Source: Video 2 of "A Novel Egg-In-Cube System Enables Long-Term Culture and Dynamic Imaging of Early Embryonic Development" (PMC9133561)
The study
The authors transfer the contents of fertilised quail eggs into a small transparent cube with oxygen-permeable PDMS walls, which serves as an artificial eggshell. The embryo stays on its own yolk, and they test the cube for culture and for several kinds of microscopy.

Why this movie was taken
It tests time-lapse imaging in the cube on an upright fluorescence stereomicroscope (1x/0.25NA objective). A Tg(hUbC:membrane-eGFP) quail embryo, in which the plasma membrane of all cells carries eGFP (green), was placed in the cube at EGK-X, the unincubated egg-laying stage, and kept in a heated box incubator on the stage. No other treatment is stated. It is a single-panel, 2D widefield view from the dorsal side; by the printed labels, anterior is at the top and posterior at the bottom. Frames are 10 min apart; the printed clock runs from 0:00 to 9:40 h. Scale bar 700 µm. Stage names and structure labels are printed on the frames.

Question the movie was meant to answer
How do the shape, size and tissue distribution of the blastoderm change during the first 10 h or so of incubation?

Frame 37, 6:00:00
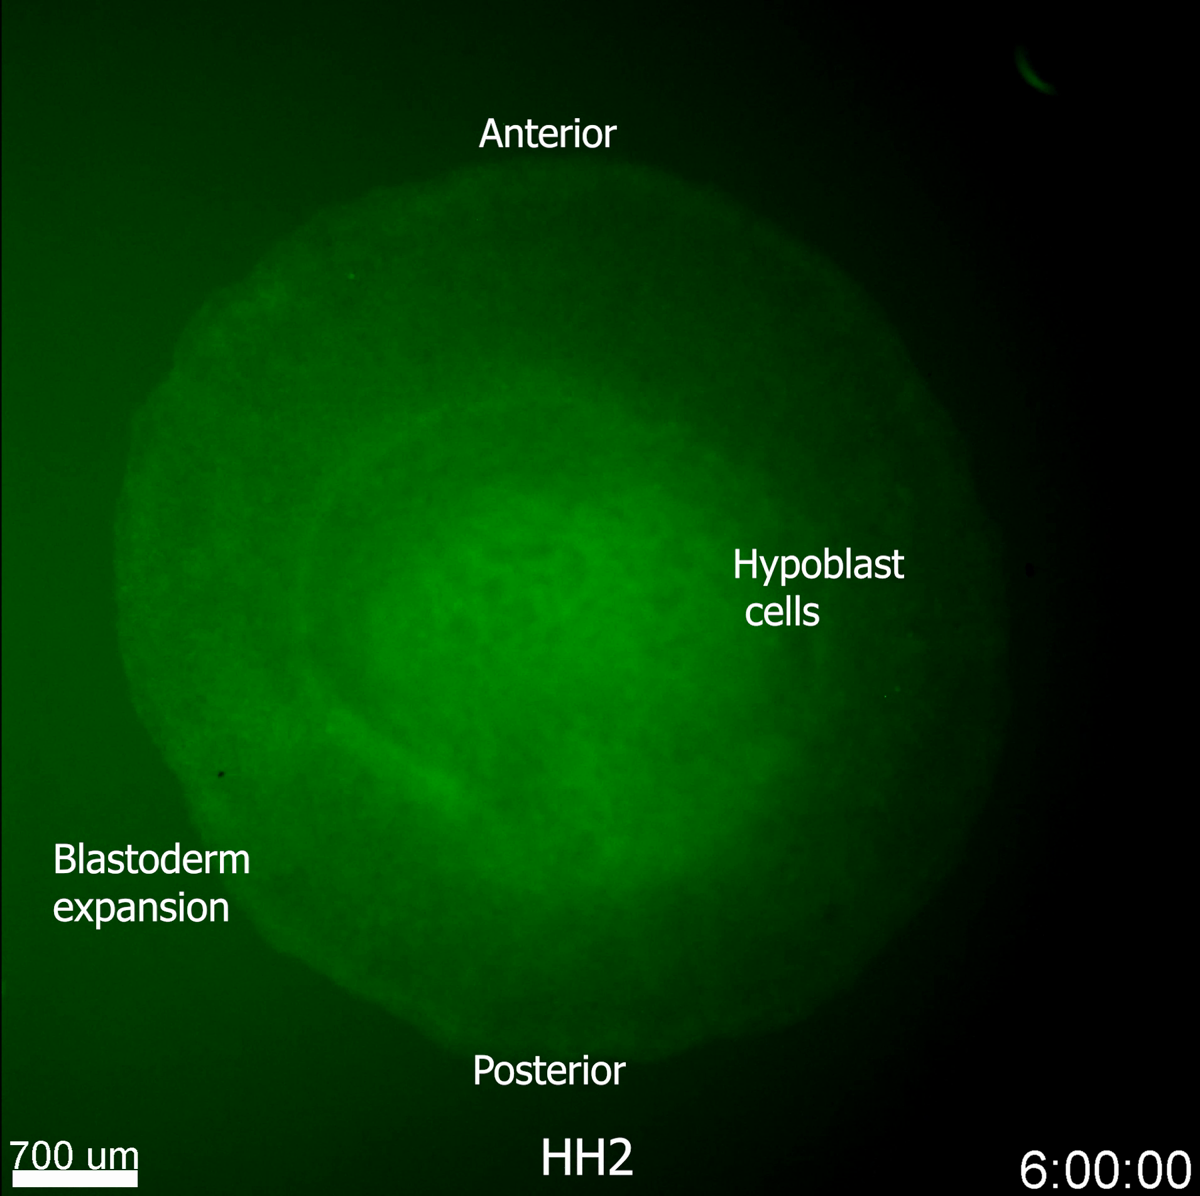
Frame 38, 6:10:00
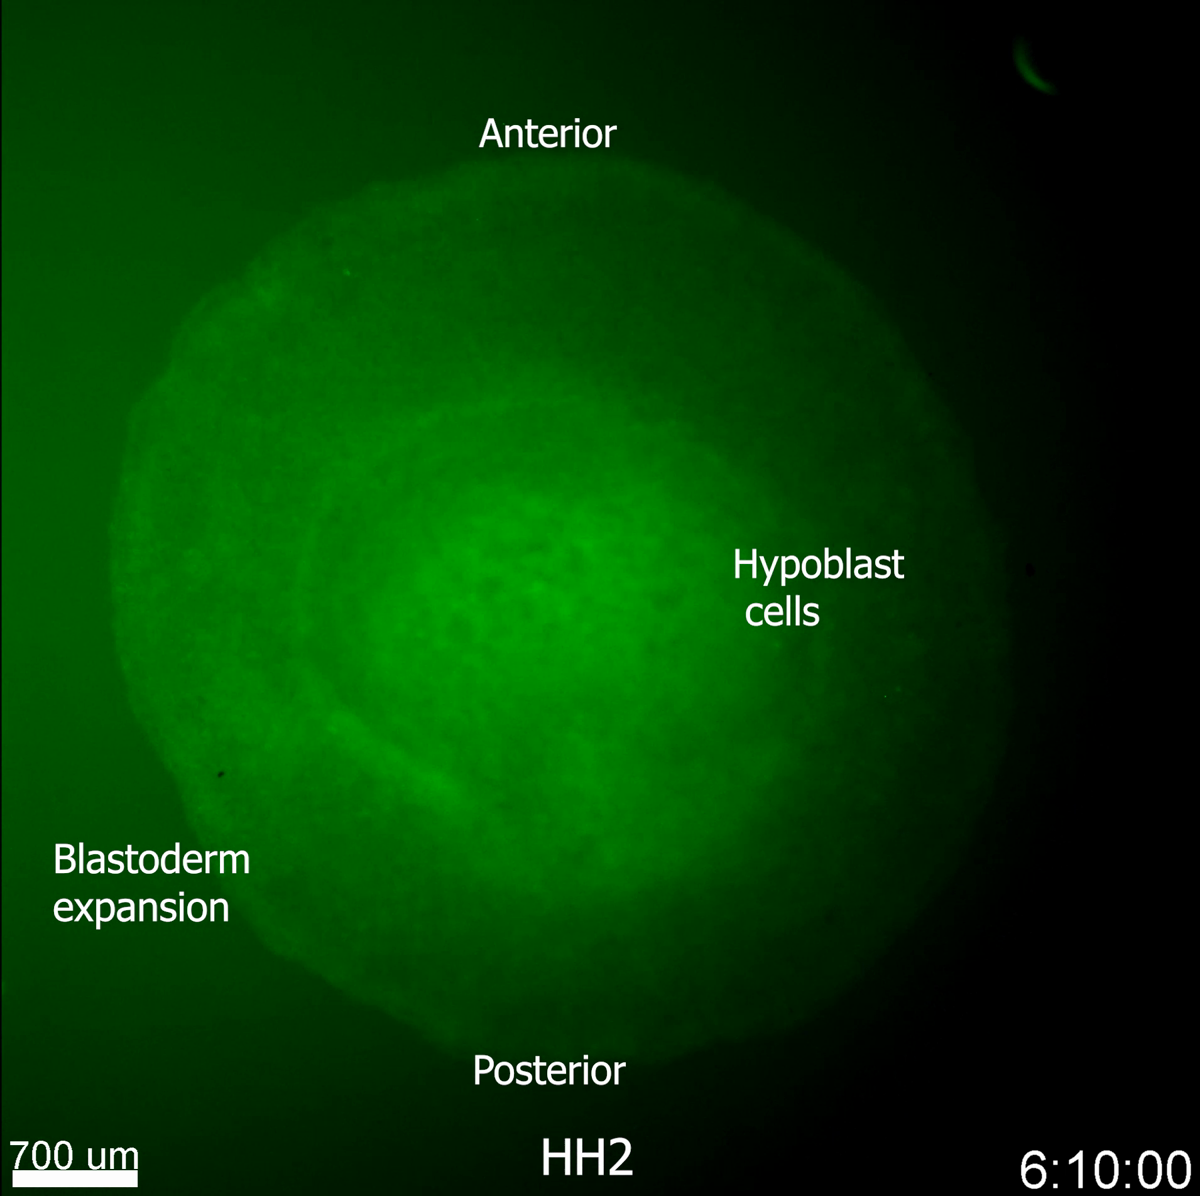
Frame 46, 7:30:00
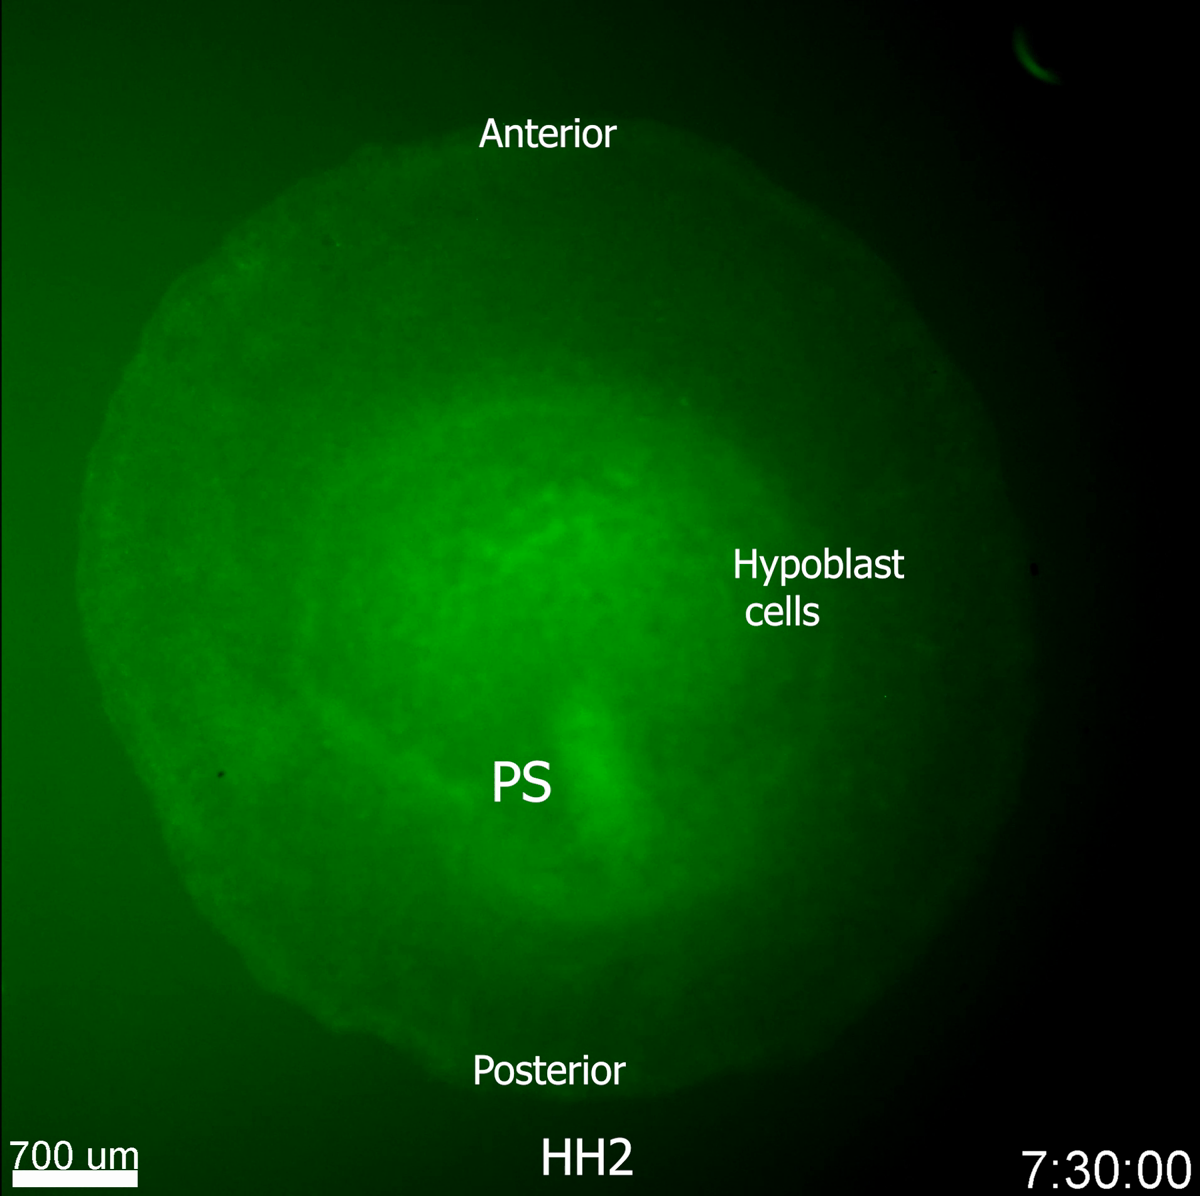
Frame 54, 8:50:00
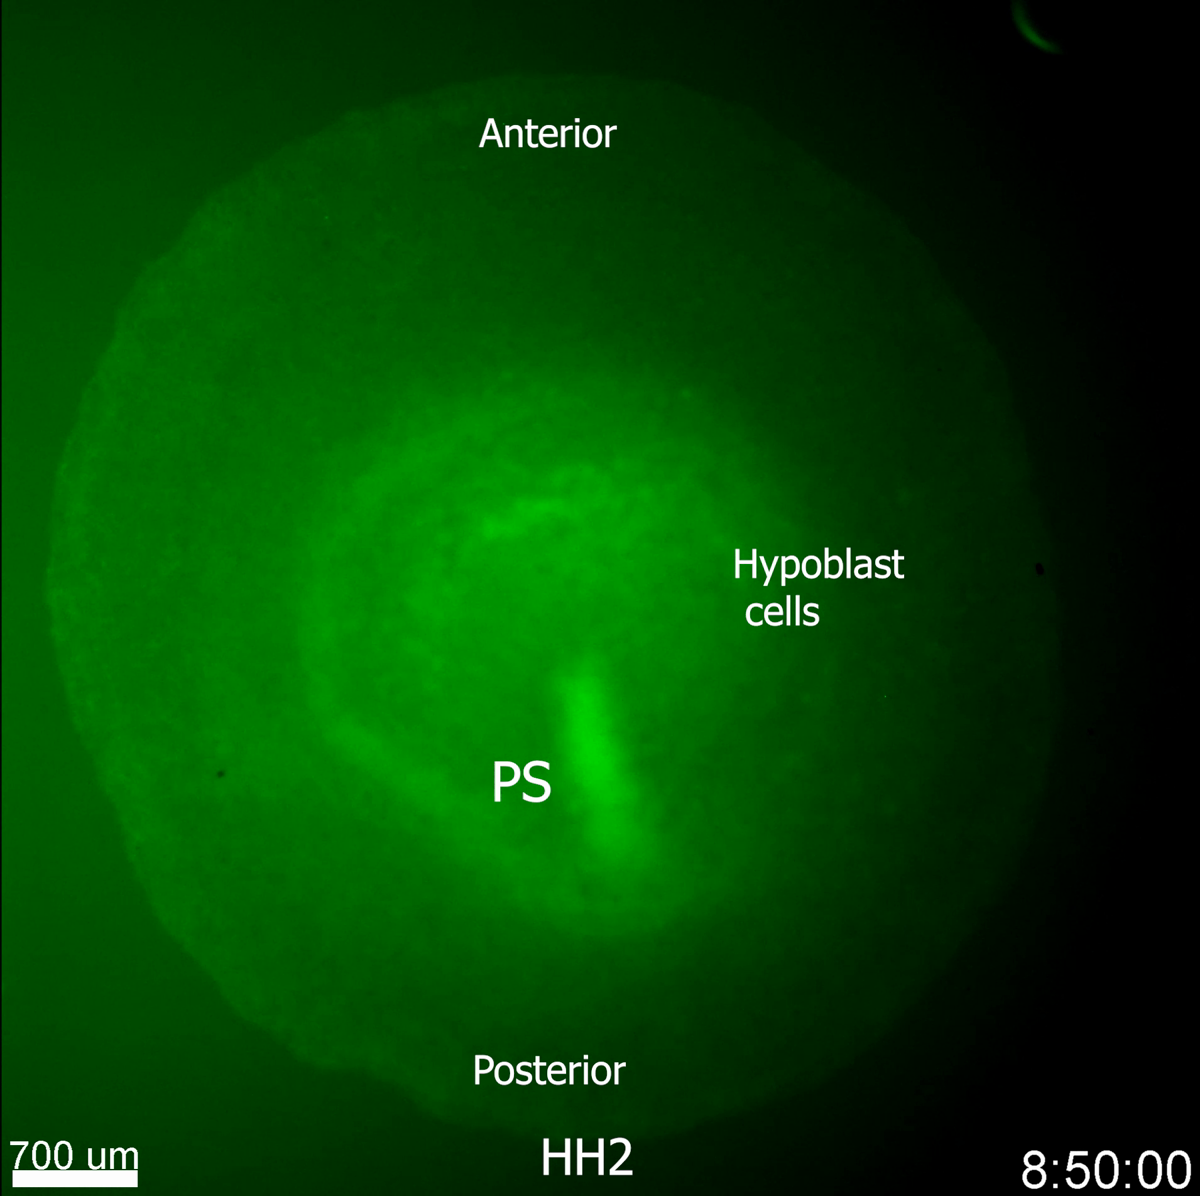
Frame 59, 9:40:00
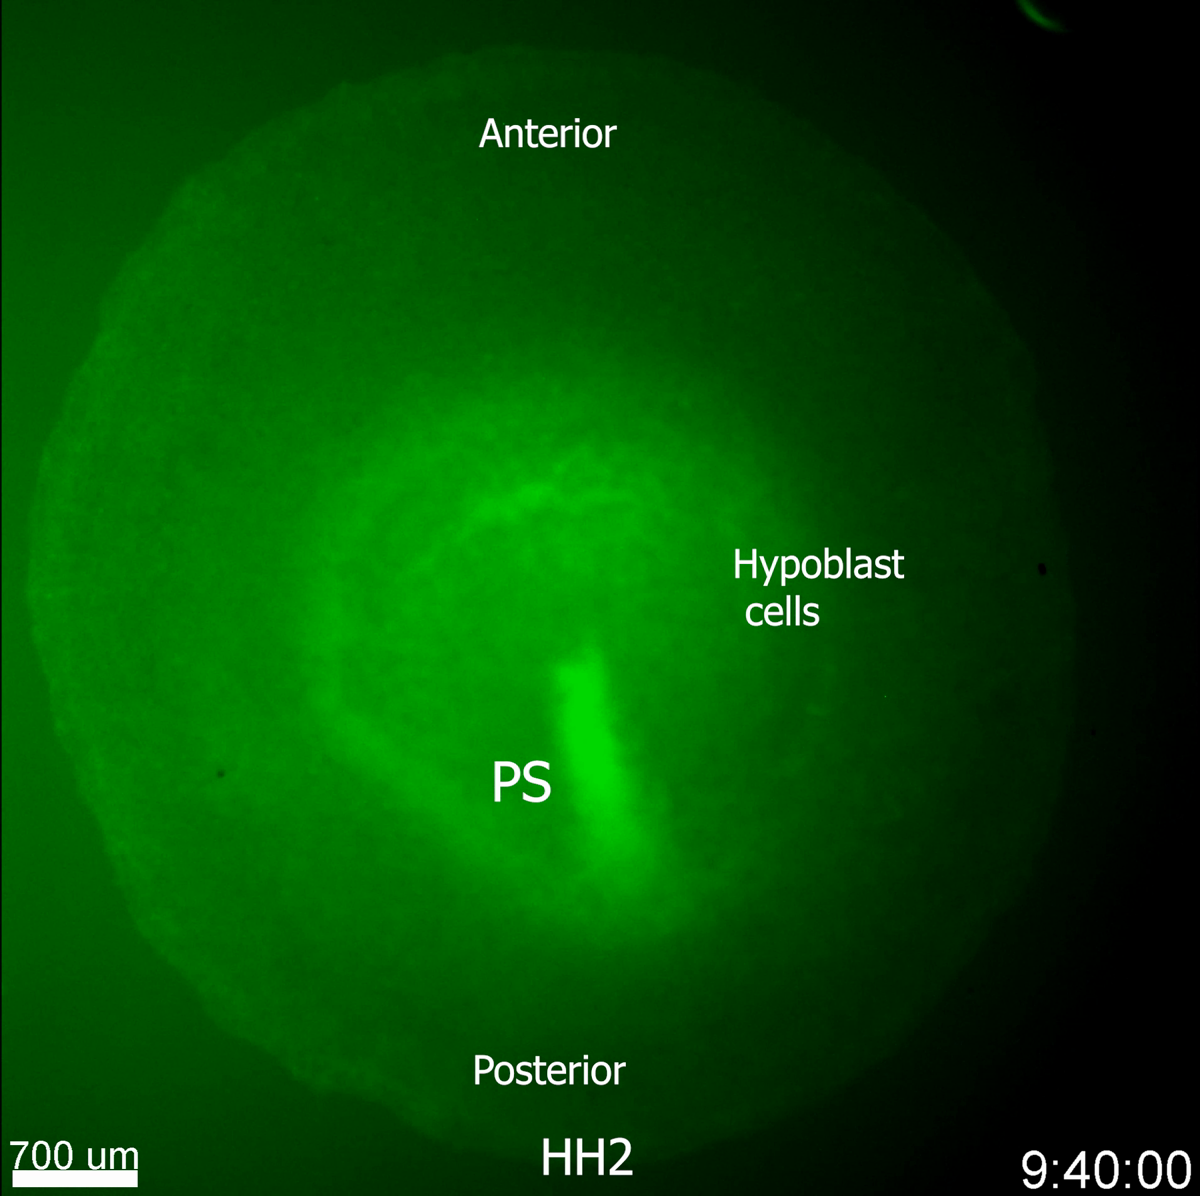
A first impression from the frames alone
A sharp dense arc forms well ahead of the streak from short oblique striations. Seen: short oblique bright and dark striations appear in the central patch at about 6:50-7:10, strengthen into a narrow band, and lengthen sideways into an arc by 9:40 as the tissue behind loses its mottling. The arc stays separate from the streak. Earlier, forward-moving tissue slowed against a nearly still anterior pellucida in the same region. Established: in chick, hypoblast is displaced anteriorly by endoblast. Inference: this may be a hypoblast ridge piled up by endoblast or by the flow, or a sheet buckling under compression where the stream stops. The striated precursor makes buckling worth testing.

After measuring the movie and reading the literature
Arc forms ahead of the quail streak
In one living quail embryo, patchy bright tissue moving forward about a millimetre ahead of the new primitive streak gathers into a narrow bright arc, probably the deep cell layer (hypoblast) forming its well-known front crescent.

What decides the matter, a section or layer marker at the arc, is not available in this movie. The arc is confirmed; its layer and cause are not.

Before the bird streak elongates, the lower layer (hypoblast) is swept forward and ends as a crescent in front of the embryo. Here, striations appear at 6:10-6:30, merge by about 7:30-8:00 and form an arc by 9:40. At 7 of 9 points along the arc, tracked tissue ended brighter than at 6:20 and above every control point, but only 4 of 9, in the left and central part, gained clearly. Camera brightness jumps at frames 37-39 precede this slow growth. The arc stays 0.94-1.04 mm ahead of the streak.

It is a moving tissue feature: one arc point traces back into the mottled patch, advancing at about 170 then 95 µm/h. Beforehand the region shortened front to back by 0.10-0.18 per hour, while boxes further back lengthened, and striations began nearly across that axis. The reader's convergence test is met in that direction.

Several measurements limit this. Sideways expansion offset most of the shortening, leaving a net area loss of only 0.01-0.05 per hour in the central front boxes. The fixed box shows no compression at 8:00-9:30, although the arc had partly left it. Checked pairs shorten most just ahead of the arc (0.69) and do not show general stretching behind it. The 'nearly still' anterior tissue is partly hidden by a printed label before 6:00. A simple pile-up is therefore not shown; alignment of patches into a line fits at least as well.

The best explanation remains hypoblast gathering into its crescent. In Video7, a band of photoconverted cells moves forward away from a stationary labelled arc, and the authors identify those cells as hypoblast by ApoA1. That is one of three movies opened; the other two cannot test it. The second membrane-eGFP embryo of this stage shows no obvious sharp arc. Endoblast pushing was not observed. Buckling is not excluded, but a compressed patchy sheet would look alike and no wavelength was resolved.

The paper reports the broad event: its legend describes a crescent-shaped hypoblast layer nearing the anterior edge, and Figure 2 shows the arc, mirror-imaged, without pointing to it. Displacement of hypoblast into a crescent is established in chick, as are its patchy origin and displacement by endoblast. What is left is the striated precursor in one embryo, a modest question for optical sections.

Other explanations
(a) Buckling or a fold under compression, about 15%. For: striations lie across the compression axis, and the arc sharpens with little net area loss. Against: compressing a mottled sheet aligns its patches in the same way; no wavelength was resolved (the 181-241 µm peaks are the lowest bins of a 128-px window); striations merge rather than form a regular train. Not excluded.
(b) Epiblast thickening or fold carried by the polonaise flow, about 10%. For: two vortices are visible and layers are not separated. Against: Video7's hypoblast band moves forward while the other labelled arc (presumed epiblast, not shown) stays still.
(c) Focus, gain or haze, under 5%. For: brightness jumps at frames 19 and 37-39. Against: the arc builds later, over about 15 frames, and moves with tracked tissue.
(d) Germ cells carried with the hypoblast may contribute; not resolvable here.

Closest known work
PMC9133561 (source, opened): same arc pictured and a crescent-shaped hypoblast named; its formation is not measured.
PMC1852305 (nearest outside paper; passages opened): transfected chick hypoblast spreads under the pellucida, then is displaced forward into the germinal crescent by full streak stages. Same movement and final shape; no narrow ridge or striated precursor in the passages read.
PMC7511600 (passages opened): review; hypoblast islands fuse, posterior hypoblast is later displaced by endoblast. No ridge in the passages read.
PMC6447691 (passages opened): quail germ cells move with hypoblast to the germinal crescent. No arc formation in the passages read.
PMC11087055 (search result only): polonaise flow.
Left as new: only the detail, in one embryo, that aligned striations coalesce into a narrow arc.

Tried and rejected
Brightened raw view: saturated. Column-wise ridge length: unstable, label-contaminated. Apparent convergence at y 440-490 before frame 37: label artefact. Two-layer velocity test: one dominant peak, with no positive control, so uninformative. Striation spectrum: no wavelength resolved. Video7 automatic peak widths: unstable, so narrowing of that band is visual only. General stretching behind the arc, claimed in my first draft: not upheld in the checked pairs. Strong areal piling-up before the arc: not upheld. Ten literature searches: none of the titles or abstract openings describes a buckled avian hypoblast or striated precursor.

